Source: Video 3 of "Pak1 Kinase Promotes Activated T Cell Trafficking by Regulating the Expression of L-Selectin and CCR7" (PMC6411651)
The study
The authors delete the kinase Pak1 in mouse T cells, activate the CD4+ T cells in culture ("blasts"), inject them intravenously into normal C57BL/6 mice and study their traffic to lymphoid organs, partly by two-photon intravital microscopy of the surgically exposed inguinal lymph node in anaesthetised mice.

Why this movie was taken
It is the Pak1-deficient counterpart of a wild-type movie (Video S2), made to examine T cells at the wall of high endothelial venules (HEVs), the vessels through which lymphocytes can enter the node. Red: dye-labelled Pak1(T)-/- CD4+ T cell blasts. Cyan: HEV, stained with injected anti-PNAd antibody. Single panel, opening with a text label card. The companion movie was taken about 15 min after injection; this movie's own caption is cut off, so its start is not certain. The clock is in min:s and reads 18:59 at the last frame; the frame interval is not given. Scale bar 15 µm, as printed.

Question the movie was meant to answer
How do T cells lacking Pak1 behave at the HEV wall, where do they go relative to the vessel, and over what time?

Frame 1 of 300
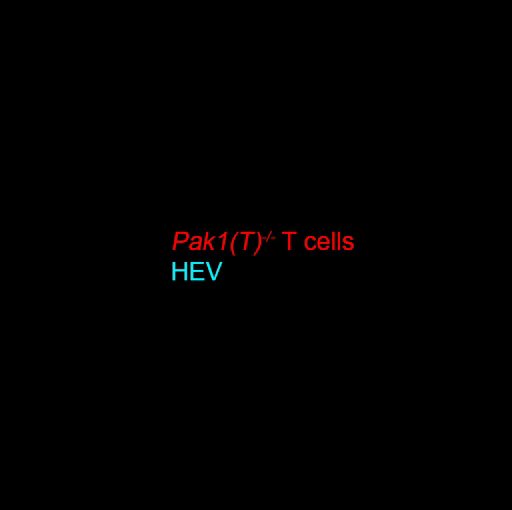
High endothelial venules are the gates through which blood lymphocytes enter a lymph node. Their plump endothelial cells carry PNAd, sulfated sialomucins that the injected antibody labels and that L-selectin on T cells binds. In work on naive T cells, this binding lets cells tether and roll. CCL21 displayed on the endothelium then signals through CCR7 and activates the integrin LFA-1, which grips ICAM-1 and arrests the cell against flow. The arrested cell polarises, crawls, crosses the endothelium and its basement membrane, often pausing around the vessel before moving into the parenchyma. Activated blasts may differ, because activation changes their L-selectin, CCR7 and integrin levels.

Pak1 is a kinase downstream of Rac and Cdc42 that regulates actin, myosin and adhesion turnover, so its loss could plausibly affect arrest, crawling, crossing or release from the wall. The recipient is normal, so the deletion is confined to the dye-labelled transferred cells and the venule keeps its own Pak1. Judging any defect will need the wild-type companion movie.

This frame is only the label card naming the Pak1-deficient T cells and the HEV. No tissue is visible, so it says nothing yet about where the cells are, whether they have adhered, or whether some have already crossed.

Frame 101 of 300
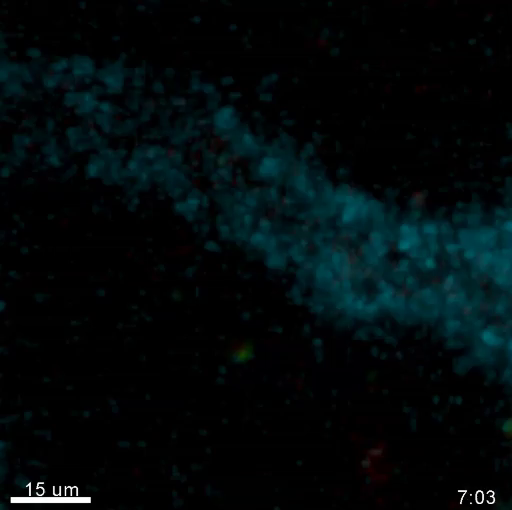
The venule is intact and displays PNAd along its whole visible length, so the address that L-selectin recognises is available, yet at 7:03 no clearly outlined Pak1-deficient T cell sits on its wall. The labelled endothelium forms a tube roughly 20-25 µm across, and its patchy stain probably reflects uneven PNAd on plump endothelial cells or uneven antibody access.

A dim, irregular spot a few micrometres wide in the tissue about 25 µm outside the vessel could be mistaken for a transferred cell that has already crossed. The authors' wider recording of this same venule (Video S1) shows it at the same place from the start of imaging, carrying the blood-vessel label, so it is probably a capillary cut across or a tracer-laden resident cell, not a T cell. It is useful as a fixed landmark for tissue drift. A fainter speck touches the outer edge of the wall, too small and weak to call a cell. The compact spots in the parenchyma that also glow in another channel are more likely autofluorescent cells or debris.

One empty moment cannot separate poor arrest from few arrivals or cells having already left.

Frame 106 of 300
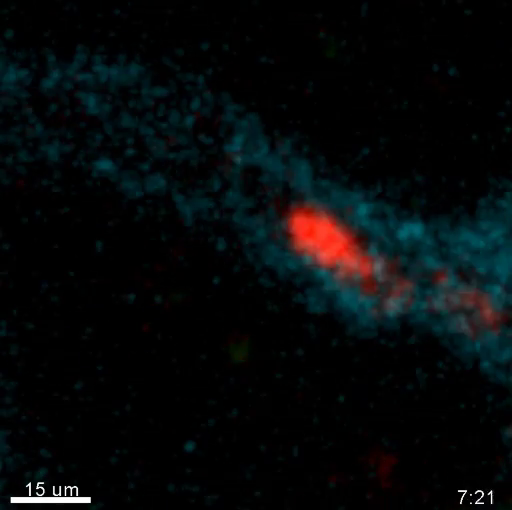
A Pak1-deficient T cell has arrived from the blood and is now inside the venule. The lumen held no such cell at 7:18, but at 7:21 a strongly dye-labelled body about 10 µm wide lies along the vessel axis, within the PNAd-stained borders. Crawling at several micrometres per minute could not bring a cell in that fast, so flow must have delivered it.

The faint, broken dye signal stretching some 35 µm along the lumen is probably the same cell caught at several positions while the image stack was being recorded. That would fit rolling on L-selectin-PNAd bonds followed or preceded by slowing, but a second cell is possible, and one time point cannot give the direction or show firm arrest. The cell's elongation may likewise be motion rather than polarisation.

The fixed spot in the tissue keeps its place, as expected of a resident structure. The speck on the outer wall has not persisted, so it was probably noise.

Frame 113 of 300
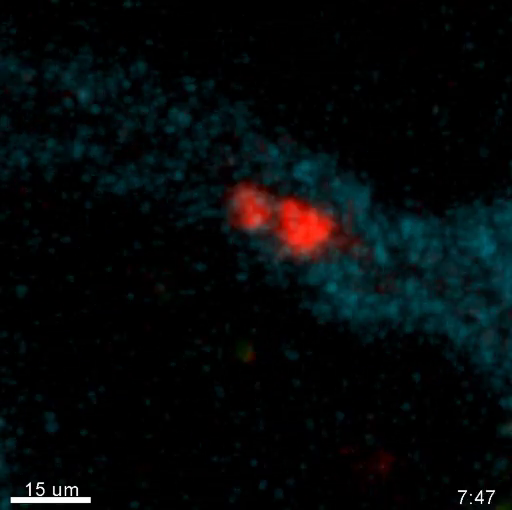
The Pak1-deficient T cell has arrested in the venule. From 7:29 to 7:47 it stays at essentially one place, rounded and about 10 µm wide, while rolling cells would typically have cleared this field within seconds. Integrin adhesion, probably LFA-1 on ICAM-1, is the likely hold, so this cell can stop without its own Pak1, at least briefly.

The dye trail has vanished and the cell rests at its far end, which supports the view that the trail was the cell moving in from the wider, more strongly stained part of the venule. A faint dye extension of a few micrometres persists on that presumed upstream side, perhaps a membrane tether or early uropod, but the cell shows no clear crawling or crossing.

At 7:47 a second, dimmer body about 8 µm wide appears beside it, probably another T cell delivered by flow. Its patchy dye could mean that it is still moving; a shed fragment is less likely, because the first cell keeps its size.

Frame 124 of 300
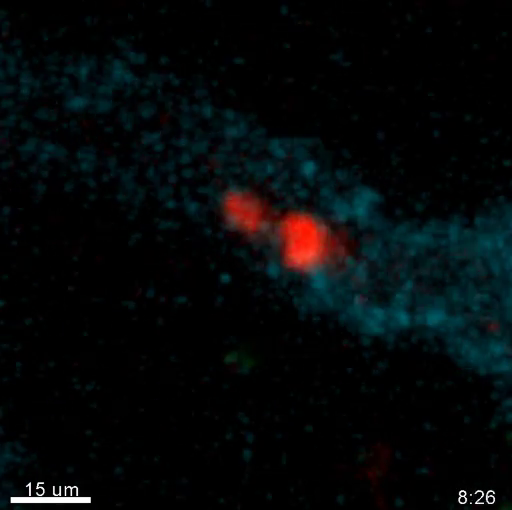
Both Pak1-deficient cells are now held in the venule. The second, dimmer cell has kept its place beside the first from 7:47 to 8:26, so it too has arrested, and my earlier suggestion that it might still be moving no longer fits. That makes two arrests without T-cell Pak1, probably through integrins, although the first cell may also have narrowed the path and helped stop the second.

The first cell is reshaping more than travelling. Its bright body shortens along the vessel and ends up elongated across it, leaning toward the nearer wall, and the gap between the cells widens by a micrometre or two. Its shift is at most about 3 µm, of which roughly 1 µm is tissue drift, so sustained crawling is not yet evident. Cortical actin remodelling is a likely cause.

The dim extension on the presumed upstream side persists as a broader lobe, which suits a uropod or spread membrane better than a thin tether. Neither cell has clearly crossed the PNAd-labelled wall.

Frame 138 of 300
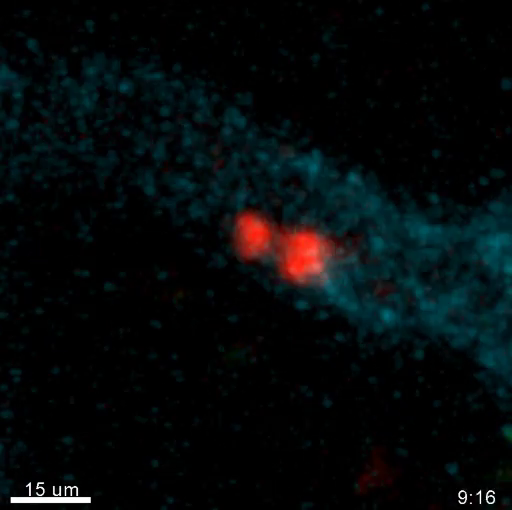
Integrin adhesion is probably still holding both Pak1-deficient cells at the venule, now for about 1.5 minutes or more, so their stop is firm rather than a pause in rolling. Wild-type lymphocytes also spend minutes on HEVs before crossing, so this alone does not indicate a defect.

The second cell is the more active one. From about 8:44 to 9:16 it closes on the first cell, reducing the distance between their centres from roughly 13 to 10 µm, and settles against the nearer wall as a compact body. Both cells and the fixed spot in the tissue also shift the same way, so part of this is tissue drift; the second cell's own movement is perhaps 2-3 µm, probably short, slow crawling driven by actin.

The first cell mostly changes shape, rounding up again as its lobe fluctuates and dwindles to wisps, which weakens the case for a stable uropod. Its centre is drawing closer to the tissue-side edge of the vessel but is still about 3 µm inside the edge of the blood-vessel label that the wider recording (Video S1) shows within the PNAd rim, so it is still at the luminal side or only entering the wall.

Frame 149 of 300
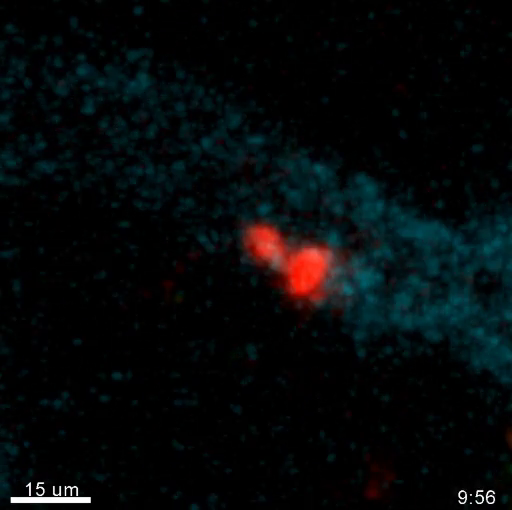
Both Pak1-deficient cells remain anchored at the venule, about 2.5 minutes after the first arrested and just over 2 minutes after the second. Adhesion is therefore lasting, while net travel stays slow. Each cell shifts about 3 µm from 9:16 to 9:56, but the vessel drifts the same way by about 1 µm, leaving perhaps 2 µm of true movement, largely toward the tissue side.

The second cell drifts toward the first and ends slightly drawn out in its direction, so their dye signals merge at the border. They probably touch, though cells at different depths could look the same. Actin-driven probing, or flow pressing one cell against the other, could do this.

The first cell keeps changing shape and now lies nearer the outer limit of the PNAd stain. Its centre comes to within about 2 µm of the edge of the blood-vessel label (Video S1), with its outer part overlapping the stained wall, so it is probably starting to enter the endothelium. Crossing is not yet shown. Slow movement at this step is expected, because naive T cells take about 1.5 min to pass the HEV endothelium (PMC9715433), and it cannot be blamed on losing Pak1.

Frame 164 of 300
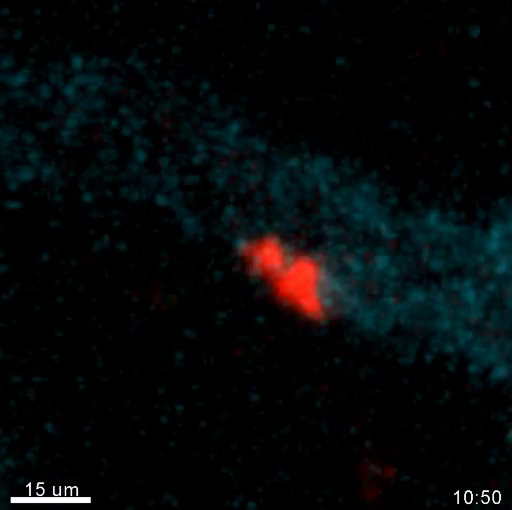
The first Pak1-deficient T cell has polarised and is passing into the venule wall. By 10:14 it tapers, and it keeps this wedge shape to 10:50, stretching from about 10 to 12-13 µm. Its narrow end points away from the second cell, partly along the vessel and partly outward. A shape held this long suggests organised actin and myosin rather than random fluctuation, so losing Pak1 does not prevent polarity. The tip could be a leading protrusion or a trailing uropod; travel is too slow to tell.

Both cells shift about 2-3 µm toward the tissue side while the fixed spot barely moves, so this is less easily put down to drift. In the wider recording of this venule (Video S1), the first cell's centre goes from about 2 µm inside the edge of the blood-vessel label to about 1 µm outside it, while it still overlaps the outer edge of the PNAd stain. The second cell's centre also reaches that edge. The first cell is therefore probably crossing the endothelium, at a pace in keeping with the 1.5 min reported for naive T cells (PMC9715433). The cells remain in apparent contact, with a visible notch between them, so they have not merged.

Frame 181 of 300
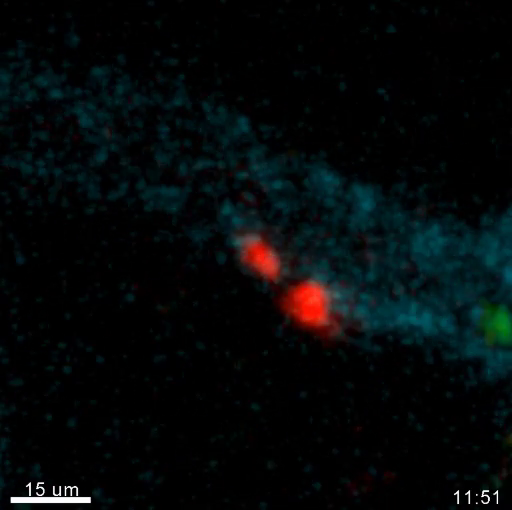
The two Pak1-deficient cells have separated, mainly because the first has begun a slow crawl along the venule wall. From 10:50 to 11:51 its body moves about 3-4 µm away from the second cell into the space its narrow tip had occupied, then rounds up, which favours that tip being a leading protrusion rather than a uropod. The vessel shifts less, so loss of Pak1 does not abolish crawling. The pace is only a little below the 5.3 ± 1.7 µm per minute of naive T cells crawling around HEVs (PMC9715433), so it is no clear sign of a defect.

The second cell stays anchored and draws out toward the first. Their link thins until the bright bodies part between 11:40 and 11:51, as a residual adhesion or stretched membrane might, with their centres now about 12 µm apart. The contact was therefore reversible. Both cells still hug the outer limit of the PNAd stain, so neither has clearly moved into the parenchyma.

A body in another channel appears farther along the venule at 11:51. In the wider recording (Video S1) that channel carries wild-type T cells sharing the circulation, so this is probably a wild-type cell delivered by flow.

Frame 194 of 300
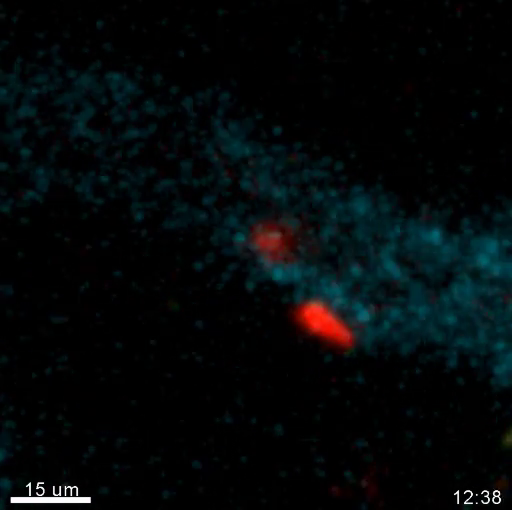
The first Pak1-deficient T cell has reached the outside of the venule, and the two cells now take different routes, their centres parting from about 12 to 18 µm. The first cell narrows into a wedge about 13 µm long and advances 4-5 µm along the wall, narrow end leading, presumably by actin-driven crawling. By 12:30 its centre lies nearly 4 µm outside the edge of the blood-vessel label (Video S1) and about 2 µm beyond the PNAd stain, so most of its 6 µm wide body is outside the vessel's outline. Depth cannot mimic this unless part of the wall is unstained, so the cell has very probably crossed the endothelium without Pak1, about 5 min after arriving, and now crawls in the perivascular space.

The second cell has lost its fixed position: from 11:58 it moves about 4 µm back from the outer limit of the PNAd stain, so that labelled endothelium now lies on its tissue side. It may be crawling around the venule's inner surface, or within or around the wall above or below the lumen. It also dims to about half and broadens while its neighbour stays bright, which suggests a change of depth or a flatter spread rather than bleaching.

The probable wild-type cell was gone by 11:58, consistent with passing in flow.

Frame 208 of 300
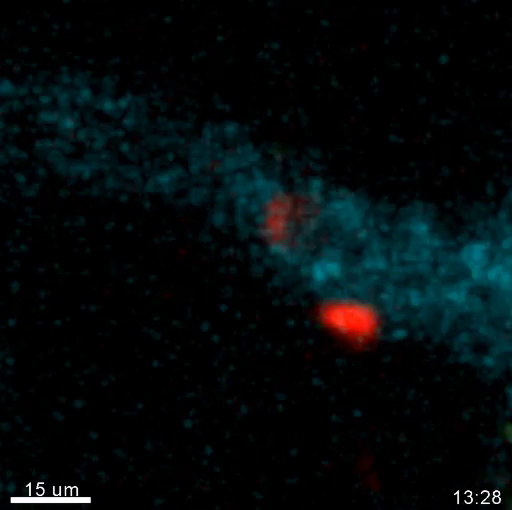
The two Pak1-deficient T cells continue on separate routes, their centres parting from about 18 to 23 µm, and both move by crawling rather than flow, which would have swept away a loose cell within seconds. The first glides about 4-5 µm further along the outside of the PNAd stain in the first half minute, close to 10 µm per minute, then pauses from about 13:06; at 13:28 the whole vessel lurches by 1-2 µm and carries it along. While moving it turns its wedge more parallel to the venule, and by 13:28 it shortens and broadens, as actomyosin contraction pulling up the rear might do. It can head toward the presumed upstream end unhindered because it now lies outside the endothelium, sheltered from flow.

The second cell shifts about 3-4 µm across the vessel and spreads transversely, still dim. Labelled endothelium now flanks it on both sides, consistent with crawling around the inner surface, though it could lie above or below the lumen. Neither cell has entered the parenchyma.

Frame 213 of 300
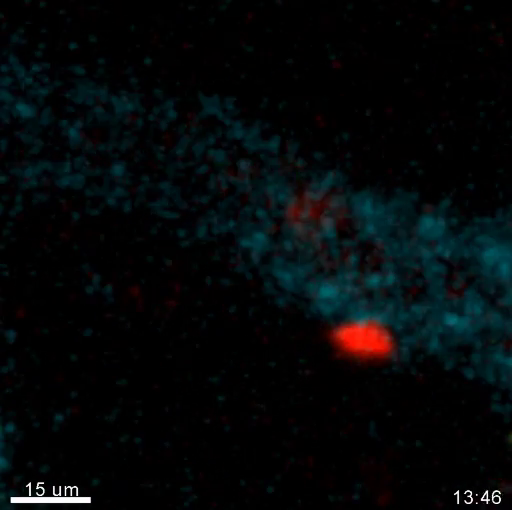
The first Pak1-deficient cell has almost stopped gliding and is mainly changing shape. It stretches into a spindle 11-12 µm long by 13:35, perhaps as actin pushes its front out, but the rear shows no clear contraction. Its apparent 4 µm shift is mostly tissue drift, since the venule moves much the same way, leaving perhaps 1-2 µm along the wall. Labelled endothelium still lies on its luminal side, so it stays pressed to the vessel without entering the parenchyma.

The second cell continues across the venule toward the opposite wall, roughly 3-5 µm against the drift, and the centres part from about 23 to 26-27 µm. This pace suits crawling over the endothelial surface. By 13:46 its dye is faint and broken, probably because it is flattening or leaving the imaged depth; the PNAd stain also weakens, which favours a depth change over cell death. Scattered dye specks inside the vessel could be noise, fragments or another cell passing through.

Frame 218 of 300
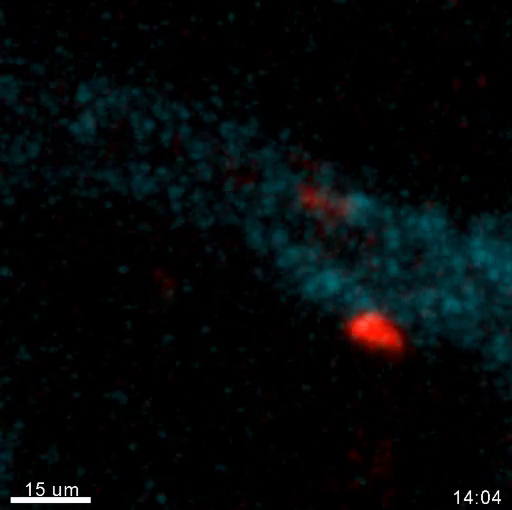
The first Pak1-deficient T cell is polarised again and creeping along the outside edge of the PNAd stain, so its slowdown was brief. Between 13:46 and 14:04 it turns from an oval into a wedge about 12 µm long that runs parallel to the venule, tapered end forward. It advances roughly 2 µm toward the presumed upstream end while the tissue drifts mainly sideways. Actin pushing the narrow front is the likely driver. Labelled endothelium stays on its luminal side, so it is still confined to the perivascular edge, with no departure into the parenchyma.

The second cell has largely stopped crossing the venule. Its faint dye becomes an elongated band near the opposite wall, and the centres remain 26-27 µm apart. Its persistence argues against its having left the imaged depth; it is probably spread on or near that endothelium.

The dim patch that becomes clearer out in the tissue is the fixed spot seen since the start, not a newly arrived T cell. The scattered specks farther along the vessel have gone, so they were transient or noise.

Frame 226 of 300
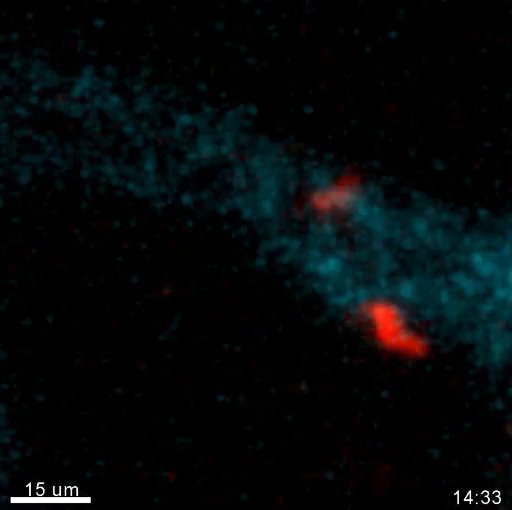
The first Pak1-deficient T cell has moved from creeping as a wedge to extending a distinct leading process. By 14:18 a narrow projection emerges from its tapered end, lengthens to about 5 µm and thickens by 14:29. At 14:33 the cell is bent, about 16 µm long and narrowed in the middle. Actin probably drives the tip forward while contents flow into it, so losing Pak1 does not block protrusion. The tip gains roughly 4 µm, but the body lags. It angles slightly away from the venule while the rear still touches the PNAd stain, which could be early exploration of the tissue or squeezing through a tight perivascular space; the cell has not detached.

The second cell also reorganises. Its faint band becomes brighter and more compact, and one end turns toward the outer limit of the opposite wall. It may be regathering or returning toward the imaged depth while probing the endothelium, but no crossing is shown. The cells' centres remain about 27 µm apart.

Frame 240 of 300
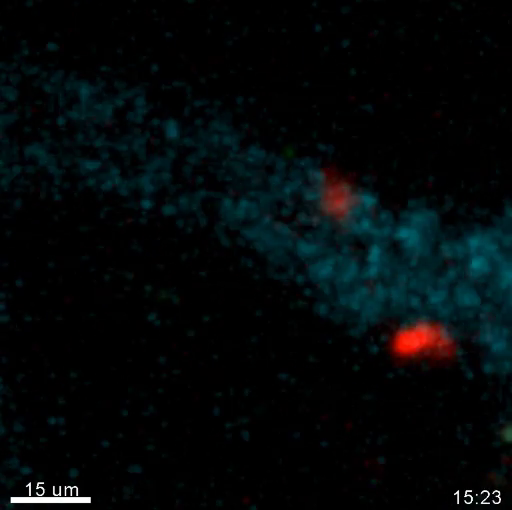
The first Pak1-deficient T cell completes a full crawling cycle, so loss of Pak1 does not stop it from retracting its rear. By 14:51 its front thickens while the rear pulls in, probably by actomyosin contraction and release of adhesions. By 15:05 the cell is a compact body about 10 µm wide, and from 15:16 a dimmer lobe spreads ahead of it, probably a thin new actin-rich front. Its centre gains roughly 5-6 µm in 50 s, about 6-7 µm per minute, with little vessel drift. It realigns parallel to the venule and still abuts the PNAd stain, so the outward bend now looks more like movement through a tight perivascular path than departure into the tissue.

The second cell stays put near the opposite wall but gradually turns to lie across that wall, its outer end reaching the limit of the PNAd stain. It may be probing or starting to enter the endothelium; no body passes outside, so crossing remains unproven. The cells' centres are now about 32 µm apart, mostly through the first cell's travel.

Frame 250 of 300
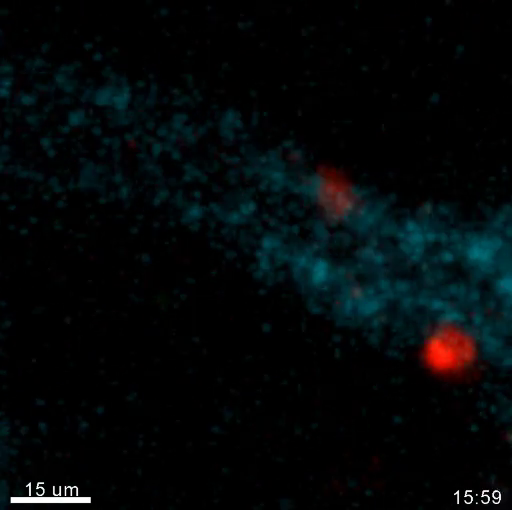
The first Pak1-deficient T cell finishes another crawling step, moving its body into the dim lobe it had spread ahead, which supports reading that lobe as a true leading front. Until 15:34 the lobe thickens and angles slightly outward while the rear gives little ground. The rear then pulls in by about 3-4 µm in 14 s, and by 15:48 the cell is compact, about 10 µm wide, with little travel afterwards. Actomyosin contraction and release of rear adhesions probably drive this.

Its centre gains about 5 µm, or 8-9 µm per minute over the 36 s interval, with little vessel drift and nearly all of it before 15:48. That is faster than the mean of about 5 µm per minute for naive T cells crawling in the perivascular channel of HEVs (PMC9715433), so its earlier slowness was not a fixed limit imposed by losing Pak1. The cell still abuts the PNAd stain and keeps following the venule rather than entering the parenchyma.

The second cell stays anchored across the opposite wall, flickering in shape without passing outside. The centres are now about 36-37 µm apart, through the first cell's travel.

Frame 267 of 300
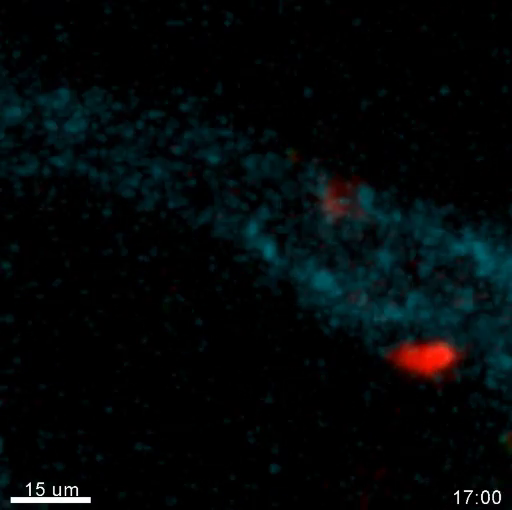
The first Pak1-deficient T cell reverses direction, so losing Pak1 does not prevent it from building a new front where its rear used to be. Until 16:20 it pauses as a compact body. By 16:31 it tapers on the side facing back along the venule, and by 16:49 it is about 13-14 µm long. The body then follows, gaining roughly 3 µm by 17:00, while a dim fringe at its old front suggests membrane being pulled in. Because the protrusion comes before the body moves, actin-driven repolarisation explains this better than a push by flow. Such turns are common in lymphocytes exploring HEVs, so this shows no defect by itself, and it suggests searching rather than steady upstream travel.

The new tip lies just outside the PNAd stain, but the body still hugs the venule, consistent with perivascular retention.

The second cell remains across the opposite wall, dimmer and patchier by 17:00, perhaps flattening or shifting depth; no crossing is visible. The centres close from about 37 to 34 µm.

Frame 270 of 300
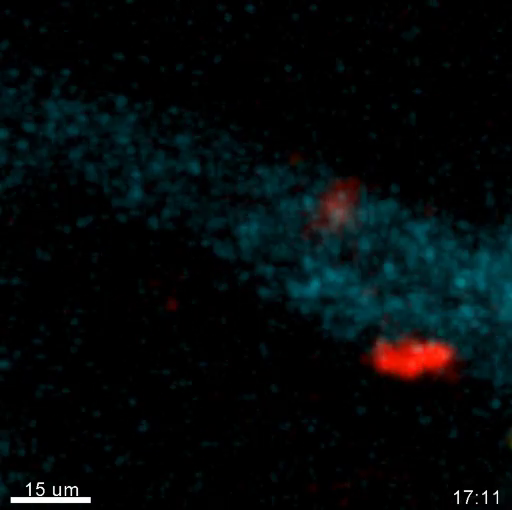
The first Pak1-deficient T cell now commits to its reversal, as the narrow tip becomes a broad front and the cell body fills it. The change comes between 17:04 and 17:07, when the cell becomes a blunt rod. By 17:11 it is about 16 µm long and slightly notched, with a faint wisp trailing at the old front. Actin probably widens the new front while the old one detaches slowly. The centre gains about 2 µm with little vessel drift, near ordinary crawling pace, though the interval is too short for a firm speed. The cell still runs along the outer limit of the PNAd stain, so it has repolarised without leaving the perivascular edge.

The second cell regains signal and compactness by 17:07, then stretches across the opposite wall, so its earlier dimming was temporary. PNAd stain also fills in between the walls, so a small depth shift may contribute. No crossing is visible; the centres are about 32 µm apart.

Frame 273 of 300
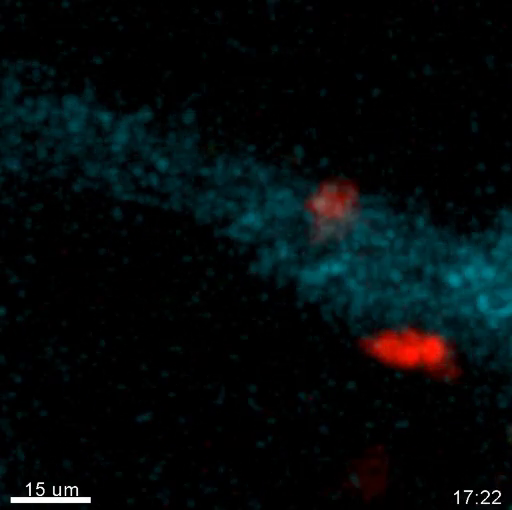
The first Pak1-deficient T cell keeps its reversed polarity but hardly advances. By 17:22 its blunt front has narrowed to a point, with a faint wisp still trailing at the old front, so actin is probably concentrating protrusion at the tip before the rear has fully let go. Its apparent shortening at 17:18 reverses by the next image and coincides with a jump of the whole vessel, so it is probably tissue motion rather than contraction. The cell still abuts the outer limit of the PNAd stain.

The second cell regathers from a transverse strip into a body 8-9 µm wide at the outer limit of the opposite wall. A dim lobe remains over the PNAd-stained side, which could be a body entering the wall ahead of its rear; crossing remains unproven. The centres are about 30 µm apart.

A dim body that reappears in the tissue more than 20 µm from the venule is the same fixed, vessel-labelled spot, brought back into view by a small shift in imaged depth. No further T cell has entered.

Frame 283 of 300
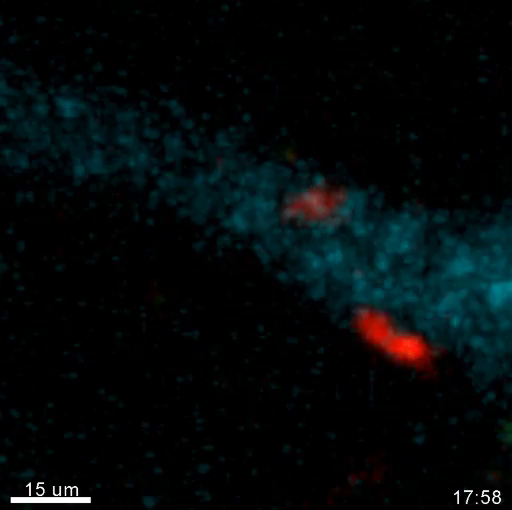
The first Pak1-deficient T cell moves material into its reversed front, so its narrow tip becomes a broad lobe. From 17:29 to 17:40 the tip swells and a waist forms behind it; by 17:58 the cell is a two-lobed body about 17 µm long, aligned with the venule. Actin-driven filling of the front probably outpaces rear release, with cortical contraction or a tight perivascular path pinching the waist. The centre shifts about 3 µm in 36 s, part of it tissue drift, so travel is slow. The front bends back against the PNAd stain, again favouring retention over departure.

The second cell's dim inner lobe disappears by 17:29, but the body then stretches along the venule and shifts 3-4 µm, probably crawling. PNAd stain now borders its outer side too, which weakens my suggestion that it was entering the wall. The centres are about 29-30 µm apart.

The fixed tissue spot fades again to specks, as its label weakens and the imaged depth shifts.

